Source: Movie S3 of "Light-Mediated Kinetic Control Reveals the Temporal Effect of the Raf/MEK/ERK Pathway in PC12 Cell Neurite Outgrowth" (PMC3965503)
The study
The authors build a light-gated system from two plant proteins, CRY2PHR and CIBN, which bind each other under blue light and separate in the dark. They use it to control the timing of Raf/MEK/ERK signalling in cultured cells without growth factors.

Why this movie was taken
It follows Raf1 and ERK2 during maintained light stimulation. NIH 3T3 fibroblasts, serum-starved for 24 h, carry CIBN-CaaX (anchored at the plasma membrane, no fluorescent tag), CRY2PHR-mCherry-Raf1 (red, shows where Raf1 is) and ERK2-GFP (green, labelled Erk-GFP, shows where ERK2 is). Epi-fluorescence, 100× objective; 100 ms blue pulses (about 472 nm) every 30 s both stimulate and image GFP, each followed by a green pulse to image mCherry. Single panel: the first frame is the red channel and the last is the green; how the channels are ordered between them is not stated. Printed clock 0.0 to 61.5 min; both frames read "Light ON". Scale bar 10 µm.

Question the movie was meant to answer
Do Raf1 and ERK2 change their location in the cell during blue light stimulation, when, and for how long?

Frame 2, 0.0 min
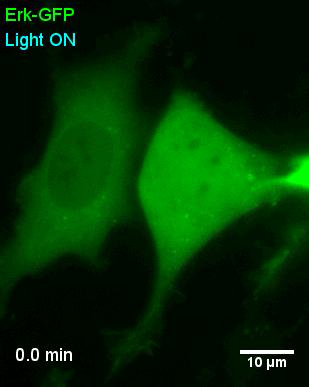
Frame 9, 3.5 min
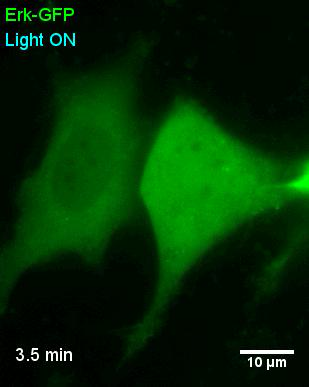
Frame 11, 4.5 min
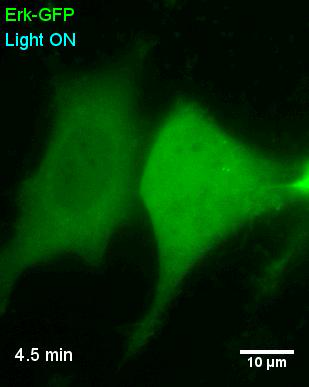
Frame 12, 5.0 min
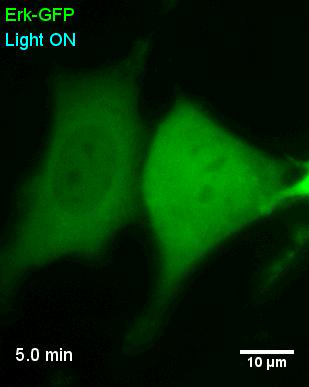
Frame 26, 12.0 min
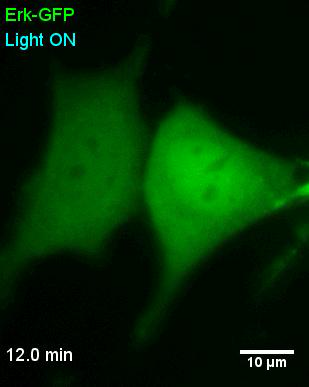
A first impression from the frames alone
The neighbour's nucleus had a crisp border while it held about 12% less ERK2 than the cytoplasm, but shows no crisp border once it reads about 25% brighter. Seen: at 0 to 6.5 min a small ERK2-GFP deficit gives a sharply outlined nucleus. The outline fades by 10 min. It does not come back as a bright oval later, even when nucleoli are distinct (about 13.5 and 60 min); instead a smooth glow covers the cell centre. Inference: a real concentration step twice the size of the old one should be at least as sharp in a similar focal plane. ERK2 may really have moved only until nucleus and cytoplasm were about level. The later excess could then come from the cell body becoming thicker around the nucleus, since its edges also look narrower and more concave later. If so, the earlier statement that both cells shift by a similar proportion overstates the neighbour, and low Raf1 gives a partial response rather than a delayed full one. A constant cell thickness cannot explain the change, so shape change or real import is needed.

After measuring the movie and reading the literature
Nuclear border hidden by cell's domed brightness
In the one cell with little Raf1, the sharp nuclear outline vanishes, but a soft step of similar size and opposite sign remains at the same edge, so ERK2 probably kept entering the nucleus past equal brightness and the missing outline is mainly an optical effect of a cell that is brighter towards its middle.

Light brings Raf1 to the membrane and ERK2 then moves into the nucleus. The question was whether one neighbouring cell with little Raf1 stopped at equal levels, since its nucleus is crisply outlined while ERK2-poor and shows no outline once it reads about 25% brighter. The decisive test, a z-stack or inert volume marker, does not exist, so everything below rests on one cell in projection.

The visual fact is right. The nucleus reads 0.86 of its surroundings at first, is level near 10-14 min and later reaches about 1.2-1.26, with no crisp line. A sharp 25% step would have been obvious. But a border is not absent: averaged frames hold a soft step at the nuclear edge, -0.11 early and +0.10 to +0.12 later. The premise that the later step should be twice the old one therefore fails. The cell already brightens towards its middle: a deficit cuts a notch into that slope, whereas an excess only steepens it. That explanation of the lost line is inference.

Dividing later averages by the level stage removes constant shape. The remaining drop peaks at the early nuclear contour, 0.088 against 0.01-0.02 away from it, and simulated smooth domes give no peak. Odd and even frames agree and other reference stages peak at the same contour. Timing also opposes thickening: the ratio rose from 1.06 to 1.26 while area fell 2.4%, then slipped to 1.21 while area fell another 9.4%. The nucleolar hole deepened relative to cytoplasm.

Results against this reading must be stated. The strictly local excess is only 0.045-0.074. Extending the outside slope inward nearly predicts the late central brightness. The nucleolar hole's share of its column dipped at frames 46-65 as a taller nucleus would predict, then recovered. The Raf1-rich cell gave a clear raw edge but no clean ratio peak over the level stage; in S5 the ratio peaked on the contour in 2 of 3 cycles; in the EGF movie one of 2 cells was clean, and the other showed 0.04-0.06 even at 30 min.

S5 does show by eye that one cell can be crisp in cycle 1 and a soft glow later despite accumulation, so a missing outline is weak evidence against import. A taller nucleus remains possible (about 15%). Whether low Raf1 gives a smaller response is untested.

The paper shows this cell in Fig 3A and reports retention for 60 min from regional ratios. Nothing here overturns that; the slight late fall in the neighbour (end/mid edge -0.021) is small. This is a measurement caution, not a biological finding.

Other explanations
1. Import stopped at parity; later brightness is a thicker cell centre (first reader), about 10%. For: area falls from 17476 to 14337 px overall, and the extrapolated outside slope nearly reaches the late inner level. Against: timing is wrong; smooth domes give no peak at the nuclear contour.
2. The nucleus became taller at constant concentration, about 15%, not excluded: it would put an edge at the contour. For: nucleolar hole share of the column dipped from 0.228 to 0.191 at frames 46-65, about what this predicts. Against: it returns to 0.213-0.231 at 66-125 while the ratio stays high. 
3. Defocus alone, about 3%: nucleolar sharpness is no worse late (0.16-0.18) than at frames 12-16 (0.146), though rim and nucleoli need not share a plane. 
4. Bleaching or display rescaling: a uniform gain with background subtracted cannot make a nucleus-shaped step. 
A mixture is plausible: some height change may inflate the regional ratio by an unknown amount.

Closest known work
Nearest opened: PMC3965503 (source; passages and figures): the same cell in Fig 3A, sustained nuclear ERK2-GFP; left over is only the edge measurement. PMC2585810 (opened, passages): ERK2-GFP in starved NIH 3T3, tau 178 s, faster shuttling and nuclear accumulation after FGF4; confocal, no border or thickness question. PMC3395631 (opened, passages): nuclear:cytoplasmic ERK ratio rises with GnRH dose, with a narrower spread than ppERK; no Raf1 recruitment or edge analysis. PMC11368818 (opened, passages): widefield projection and diffraction bias intensity and size in bacteria; same kind of caution, different cells. PMC11477372 (opened, passages): Raf/MEK/ERK co-translocation assay, different question. PMC12803210 (search abstract only, not opened): opto-miniRaf, graded ERK control. Nothing biological is left as new.

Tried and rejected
First fitting script returned no output, redone smaller. Nucleolar tracking unreliable before about frame 12 (correlation 0.5-0.7), so interpolated ellipse fits were used there. Quadratic-plus-step fits unstable (level stage reads -0.117 without a visible border; a 25% injection at 2 px was recovered as 0.208), not used as sole evidence. Free ellipse fits on late and ratio images and automatic S5 fits ran to bounds or cell edge; replaced by concentric-scale scans, with S5 and S4 outlines placed by hand. Raf1-rich cell as ratio control was inconclusive against frames 26-30, perhaps because it had already imported ERK2 by then, which is inference.

